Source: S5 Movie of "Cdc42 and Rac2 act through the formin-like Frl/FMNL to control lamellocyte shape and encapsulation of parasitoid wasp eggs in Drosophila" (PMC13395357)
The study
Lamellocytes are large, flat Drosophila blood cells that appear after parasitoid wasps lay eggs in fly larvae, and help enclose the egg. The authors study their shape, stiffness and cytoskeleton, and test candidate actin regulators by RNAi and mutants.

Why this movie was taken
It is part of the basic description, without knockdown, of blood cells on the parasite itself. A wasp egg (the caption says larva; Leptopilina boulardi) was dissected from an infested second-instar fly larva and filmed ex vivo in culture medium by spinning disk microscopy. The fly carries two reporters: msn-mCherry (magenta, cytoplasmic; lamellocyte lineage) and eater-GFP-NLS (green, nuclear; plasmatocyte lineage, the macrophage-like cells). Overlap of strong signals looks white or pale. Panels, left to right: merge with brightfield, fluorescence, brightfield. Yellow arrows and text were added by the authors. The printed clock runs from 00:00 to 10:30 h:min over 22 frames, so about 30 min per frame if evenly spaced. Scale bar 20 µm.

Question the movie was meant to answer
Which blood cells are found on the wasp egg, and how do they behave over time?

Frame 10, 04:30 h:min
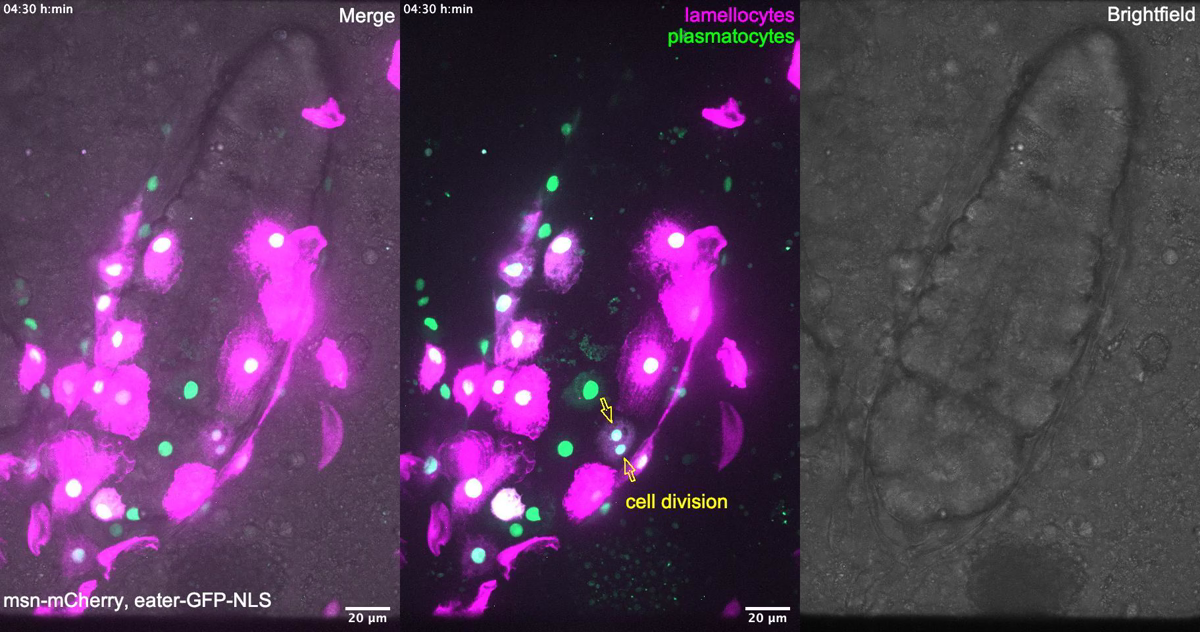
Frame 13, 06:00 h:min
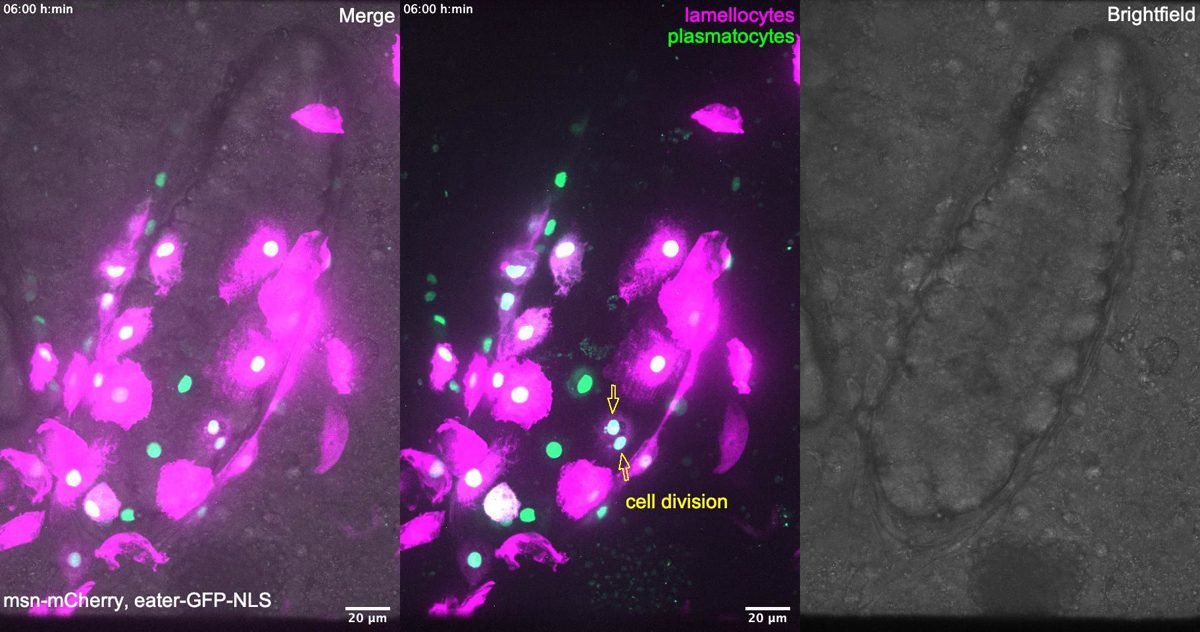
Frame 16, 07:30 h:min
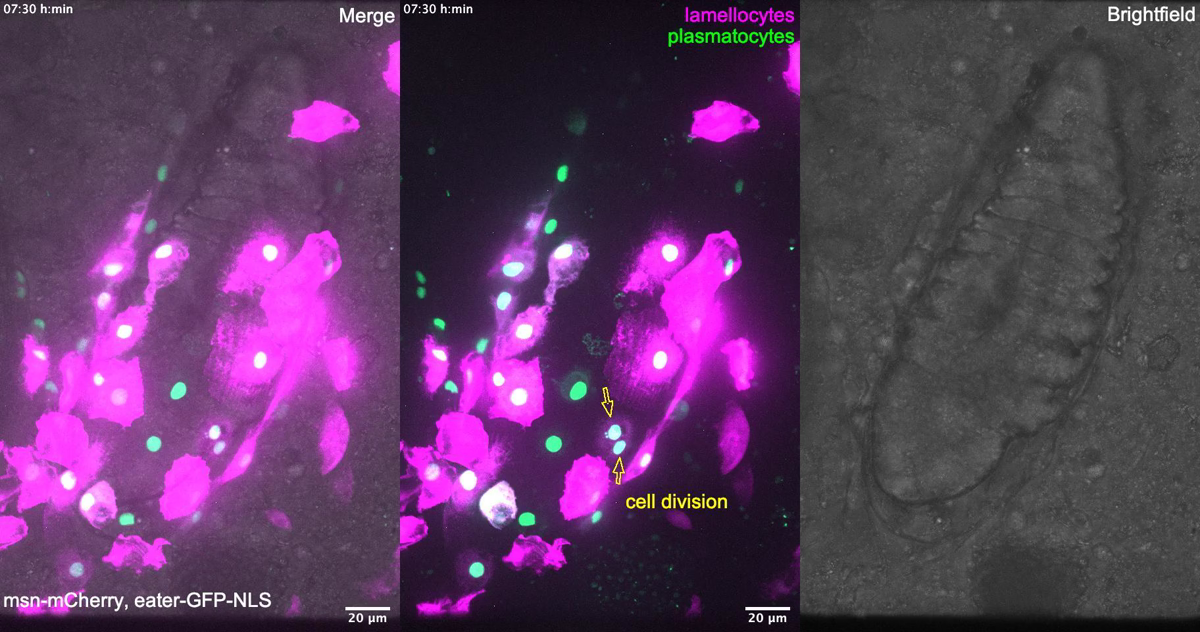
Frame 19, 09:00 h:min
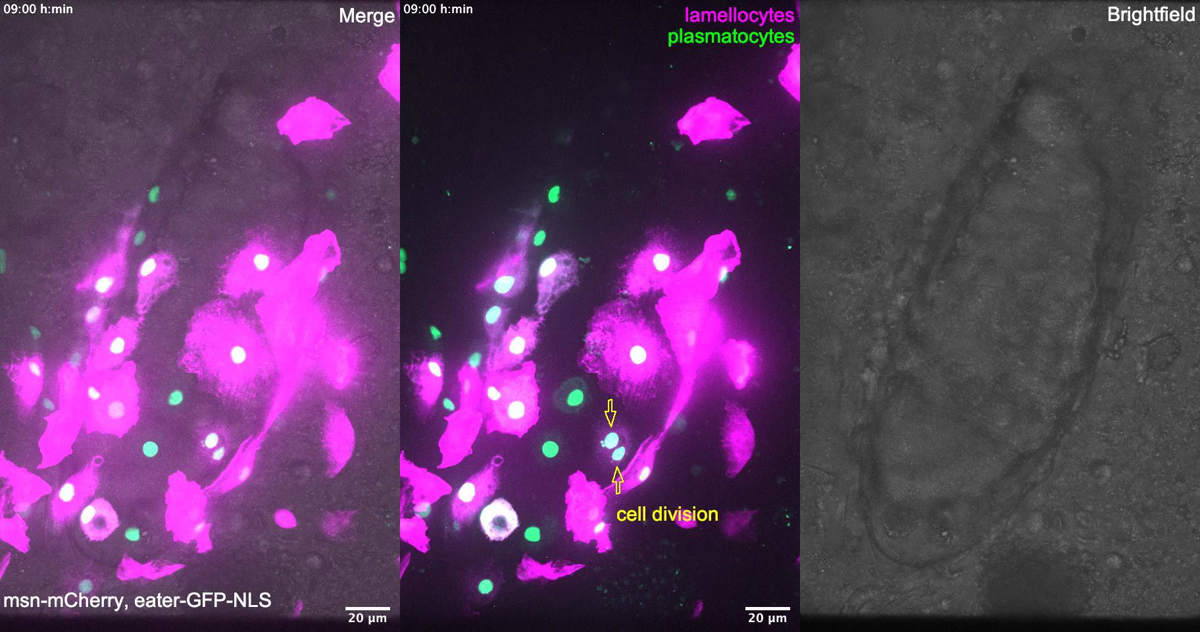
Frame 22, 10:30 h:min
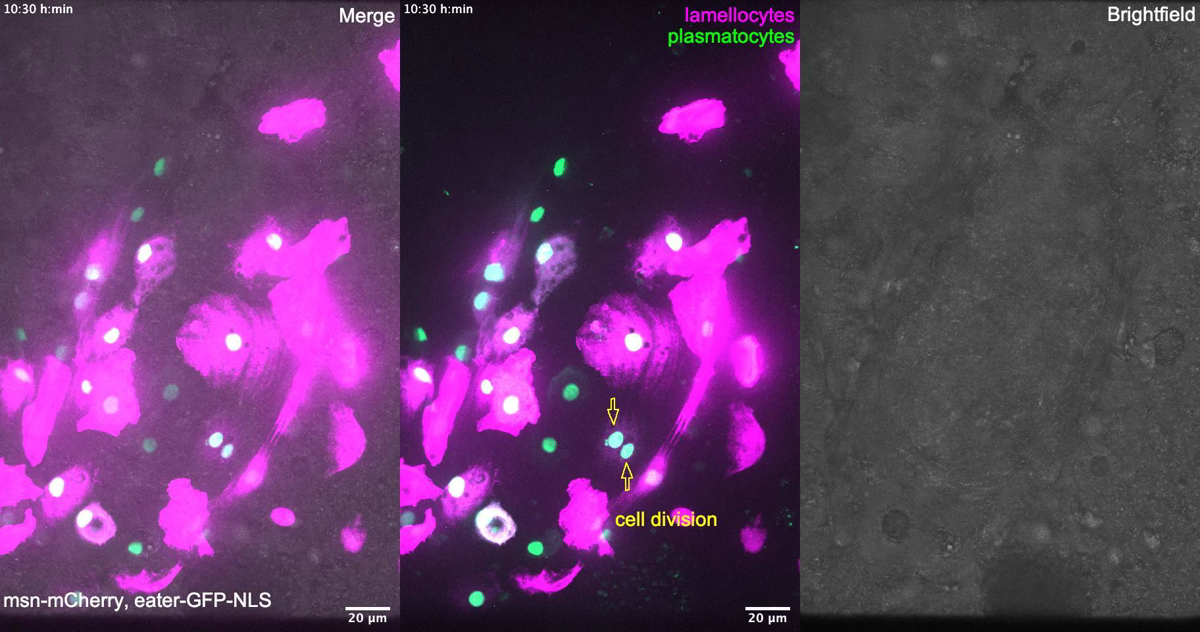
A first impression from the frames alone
A lamellocyte-lineage cell appears to engulf a plasmatocyte on the parasite. Seen: two GFP-only nuclei lie beside the rounded cell early on. One is partly overlapped by about 06:00, sits in a reporter-poor pocket from about 06:30, and leaves only a dim trace in a dark hole ringed by cytoplasm by 09:00 to 10:30. The other stays free nearby. Known: lamellocytes are usually described as encapsulating rather than phagocytic, while plasmatocytes clear dying cells. Inference: a cell that has started msn may keep phagocytic ability and remove a neighbour, which would edit the cell mix of the capsule. Entry by the plasmatocyte itself (entosis-like) or indentation from above or below is also possible.

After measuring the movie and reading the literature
A fly blood cell seems to swallow its neighbour
In one event in one movie (1 of 1), a rounded blood cell carrying both the macrophage and the capsule-cell colours appears to close around a neighbouring macrophage-type cell on a wasp egg over about three hours, while the neighbour's nucleus fades; whether it was truly swallowed in depth, and what kind of cell did it, is untested.

The decisive tests cannot be run: there is no z-stack, membrane marker, pH reporter or death dye. What follows rests on 1 event in 1 movie.

Two cells with only the plasmatocyte nuclear reporter sit beside a rounded cell bright in both colours on the wasp egg. From 05:00 the lower nucleus touches it. At 06:30 a round pocket poor in both colours is visible, with arms of the bright cell on either side; by about 08:00-09:00 the ring is closed in projection. The nucleus falls from 244-251 to 168 grey levels by 07:00, while its free neighbour holds at 245-254 to the end. Drift, bleaching and repeated frames do not account for this.

Engulfment of one blood cell by the other is the best explanation (about 65%). Several measurements pull the other way. The pocket first opens 4-4.6 µm from the nucleus centre and meets it only by frames 16-17, which fits either unlabelled cytoplasm entering first or an independent vacuole. Dimming begins before closure. The host was enlarging from the first frames. Of seven GFP-only nuclei detected at the start, five stay steady and two are lost; the second fades beside another cell with no pocket obvious to the eye, so depth may dim a nucleus here. The green trace in the late hole was not followed continuously as the nucleus.

Calling the eater a lamellocyte is not supported. Its nuclear-targeted GFP fills the cell, no nucleus stands out, and it stays round with filopodia and small vacuoles while magenta neighbours spread. The same reporters earlier defined activated plasmatocytes with mCherry specks and type II lamellocytes with nuclear GFP; this cell matches neither neatly.

The source paper does not describe it. The text mentions intermediates, spreading and division; Fig 1F' cuts the eater at its lower edge and stops at 7 h; Fig 5 shows fixed eggs. Reviewer files returned no text. Other movies opened lack lineage markers, so repetition is untestable.

Plasmatocytes are known to take up cell fragments, and bead-filled phagocytes can become lamellocytes; lamellocytes are described as non-phagocytic. The nearest paper, Anderl 2016, suggests the reverse direction: plasmatocytes taking up lamellocyte material. What remains new is a single filmed, apparent whole-cell meal by a double-positive cell on a parasite, most simply a new instance of hemocyte clearance. The raw z-stack would decide enclosure; a death dye would decide whether the target was alive.

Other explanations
1) Target lies above or below, or indents the host without internalisation (about 17%). For: no z; another nucleus dims without a pocket; dimming before closure. Against: a projection of overlap should not make a two-colour hole (if it is a projection, which Methods passages do not state); neighbour steady. 2) Independent vacuole in a swelling, perhaps failing host while the nucleus leaves focus or lyses (about 12%). For: pocket opens 4-4.6 µm from the nucleus centre; host grows from frame 1, has small vacuoles from frame 4 on and no nuclear confinement of GFP; dark round body about 12 µm in brightfield at frame 22. Against: nucleus and pocket coincide by frames 16-17; host keeps filopodia and arms. 3) Entry by the target, entosis-like (about 4%). For: gap closes over frames 1-11 and it is not known which cell moved. Against: host arms extend around it and its nucleus dims. 4) Fusion (about 2%). Against: pocket stays poor in both colours. Ordinary macrophage clearance of a dying cell is compatible with uptake and is the favoured ordinary form of it.

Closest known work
Nearest: PMC4945071 (Anderl 2016; passages opened). Same: dual msn-Cherry/eaterGFP reporter, L. boulardi; defines activated plasmatocytes (high GFP, mCherry foci) and type II lamellocytes (nuclear GFP plus cytoplasmic mCherry), and suggests foci may come from phagocytosed lamellocyte material. Differs: no filmed engulfment of a plasmatocyte in the passages read; the suggested direction is the reverse. What is left as new: one filmed apparent whole-cell uptake of a GFP-only cell by a double-positive cell on the parasite. PMC2988793 (opened): bead-fed phagocytes become L1-positive lamellocytes holding beads; beads, uptake before conversion. PMC11011451 (opened): D. willistoni giant capsule cells take up bacteria; calls D. melanogaster lamellocytes non-phagocytic. PMC9348853 (opened): plasmatocytes phagocytose cell fragments, possibly from lamellocyte turnover. PMC5742343 and PMC9205596 (abstracts only): apoptotic-cell clearance; cyst cells removing live germ cells.

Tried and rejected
Bleaching or display scaling: neighbour steady at 245-254. Drift or repeated frames: none in the key interval. Brightfield test of internalisation: egg edge and focus change obscure frames 12-18; only a dark round body at frames 19-22. First pocket measurement crashed, rerun in a check. Host growth as swallowed volume: rejected, growth starts early. Not run: a matched intensity and pocket measurement on the second lost nucleus near (670,388); it was judged only by eye and track. Six searches (37 include one on the reporter line) found no direct match among titles and abstracts.

